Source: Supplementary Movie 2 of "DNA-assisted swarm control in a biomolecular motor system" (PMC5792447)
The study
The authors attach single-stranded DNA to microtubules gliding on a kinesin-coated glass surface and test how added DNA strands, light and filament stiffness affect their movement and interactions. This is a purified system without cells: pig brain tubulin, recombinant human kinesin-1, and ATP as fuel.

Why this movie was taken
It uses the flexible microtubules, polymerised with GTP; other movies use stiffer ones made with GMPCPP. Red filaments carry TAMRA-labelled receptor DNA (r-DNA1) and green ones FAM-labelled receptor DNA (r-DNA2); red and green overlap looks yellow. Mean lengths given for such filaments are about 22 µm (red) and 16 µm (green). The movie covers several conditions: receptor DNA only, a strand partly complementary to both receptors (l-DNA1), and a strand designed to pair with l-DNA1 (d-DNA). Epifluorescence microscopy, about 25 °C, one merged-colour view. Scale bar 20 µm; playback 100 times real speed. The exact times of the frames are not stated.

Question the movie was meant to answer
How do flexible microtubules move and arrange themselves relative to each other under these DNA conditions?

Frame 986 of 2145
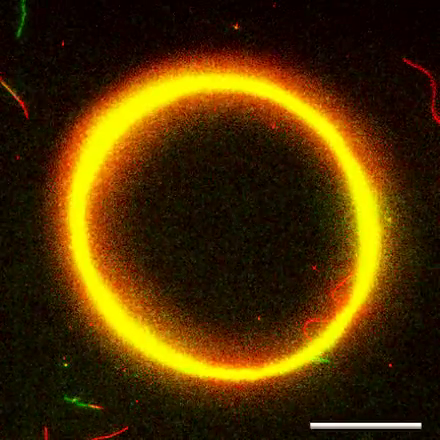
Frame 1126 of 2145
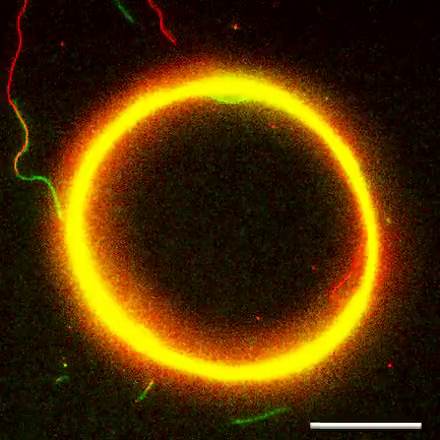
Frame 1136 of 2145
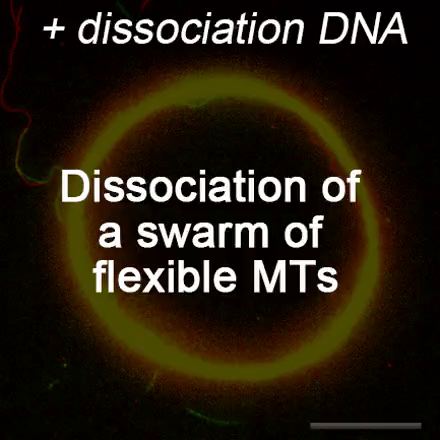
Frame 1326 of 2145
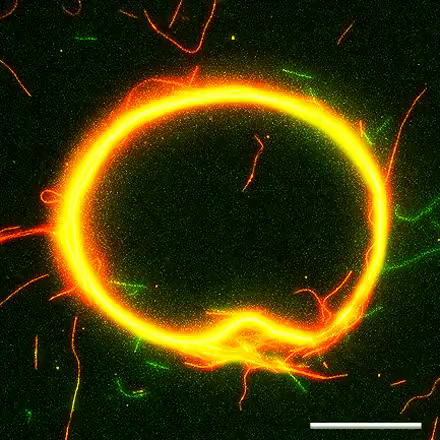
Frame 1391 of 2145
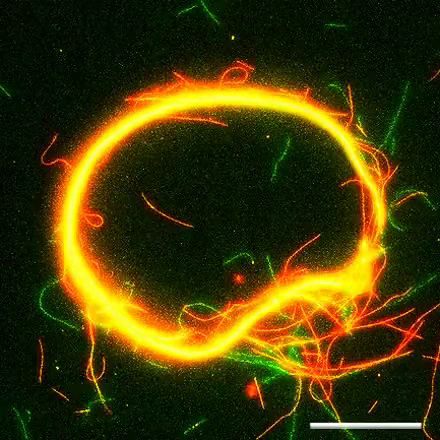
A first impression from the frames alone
The same patch of glass snags filaments before d-DNA and then hosts the ring's failure and its last remnant. Seen: with linker only, r-DNA1 loops stay at the lower-right inner edge while the ring slides past (945-1126). At 1326, hooked r-DNA1 filaments sit at almost the same place, judged from the contact sheets. The bundle buckles just upstream of it in the sense of circulation, then knots and zigzags close by (1361-1501). The final mixed core stays only several micrometres away, and a short r-DNA2 rod and r-DNA1 segment just below that core also stay put, from about 1829. Inference: a lasting surface trap, such as inactive motors, a dense motor patch or a stuck filament, may choose where a chemically weakened ring breaks. Dissociation would then be a local mechanical failure seeded by a defect as well as uniform melting. The notes treat these events separately, and note 11 argues against a permanent obstruction because the big jam cleared.

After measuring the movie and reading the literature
A stuck filament near where a ring fails
In the one ring filmed falling apart, a filament stayed snagged at the same spot on the glass before and after the dissolving DNA was added and the largest last clump sat 3-6 µm from it, but the ring's thinnest stretch was also there, so what made the ring fail cannot be settled.

A ring of cross-linked microtubules circulates on kinesin and falls apart when d-DNA removes the linker. The first reader proposed that one patch of glass snagged filaments beforehand and later hosted the ring's failure and last remnant. The cause cannot be settled here: one ring was filmed dissolving, the onset of buckling was cut, and none of the three other movies opened offers a second case.

The snag is real. After aligning both segments on eight fixed specks to about 1 px, a hooked red filament stays at one point in 13 of 13 linker acquisitions tested, while the ring's thickness pattern turns about half a revolution. The same hook remains in the first 4 of 4 d-DNA acquisitions, until the buckling bundle runs over it at 1361. It is 1 of 3 inner-edge loops; the other two slide. It may not be the only snag: red material dwelt on the outer edge elsewhere, and a general stillness score was nearly as high at az 335-353.

The largest of four static late clusters lies 3.4 µm (peak) to 5.5 µm (centroid) from the hook, after the brightest spot had wandered. The buckle crest and knot lie about 15-16 µm away, so they share the sector, not the spot.

A second predictor emerged. The ring's width profile survives the cut: one rotation matches with r = 0.95 at 1325, next best 0.46. The sector just ahead of the buckle was already the thinnest before d-DNA, in the lowest 3-6%. With linker, the ring moves equally fast upstream, across and downstream of the hook. I therefore favour, at about 50%, failure at this thin sector followed by a jam at lower right.

Evidence against that reading: the thin sector was at the hook when filming resumed; its later motion could equally be the freed downstream end gliding away from a held upstream end; the buckle crest stalled; and one inconsistent measure suggests upstream slowing, as an obstacle could cause. Width was measured on a saturated image at one threshold. The hook's rotation control had no shift search.

Fig. 3e evidently shows this ring without comment on the break site. Pinning and looping of single gliding microtubules is known (PMC9719553). What remains new is the relation of one snag and one thin sector to one ring's failure.

Verdict: snag and nearby remnant seen; a glass trap choosing the break site is possible but untested.

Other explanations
1. Glass trap alone seeds the break (finder's reading), about 20%. For: a lasting snag through 757-1353; remnant core 3.4-5.5 µm away; buckle on its upstream side; crest stall and possible upstream slowing. Against: no slowing of the intact ring; in the one passage filmed, the thin sector passed the hook with linker without breaking (about frame 1073, interpolated); knot held about 16 µm beyond the hook; hook overrun at 1361. 
2. Thin sector and snag needed together, about 20%. Fits the timing; onset unfilmed. 
3. Coincidence, or another cause such as uneven arrival of d-DNA, about 10%. For one preselected site, a remnant within about 9 degrees has about a 5% chance; the site was chosen after the fact, so this is weaker than it sounds. 
4. Misregistration or repeated frames: excluded by the speck fit and repeat count. 
Missing tests: other dissolving rings with mapped snags and widths; the unfilmed onset; a shift-searched rotation control; other width thresholds.

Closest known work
Nearest, PMC9719553 (opened by passages): single microtubules gliding on kinesin are pinned at an obstacle, 'most probably a defective kinesin motor or a dust particle', then bend, spiral or fishtail; 111 of 116 breaks occurred while pinned. Same: a pinned, kinesin-driven, looping filament. Differs: single filaments, no DNA-linked ring. What is left as new is only the placing of one such snag, and of a thin sector, relative to the failure of one DNA-linked ring. 
PMC6079095 (opened by passages): d-DNA dose study of circular swarms by association ratio; no break position in the passages read. 
PMC11141615 (opened by passages): autonomous assembly and disassembly; no localised failure in the passages read. 
PMC12056559 (abstract only): simulated pinned filaments. 
PMC5792447 (source): this ring in Fig. 3e, without analysis.

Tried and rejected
A ridge-filter kymograph failed on a library error and was replaced by polar strips. The static-patch score by azimuth does not single out the hook (az 335-353 scored nearly as high, and 293-299 higher), so it was not used to claim a unique snag. The upstream ring speed after d-DNA is inconsistent (0.5-8 degrees per acquisition) and disagrees with the trailing-end sweep; it is reported as evidence against my reading but not relied on. Speeds in µm/s were not derived because acquisition times are not stated. A shift-searched rotation control and other width thresholds were not run because the call limit was reached.

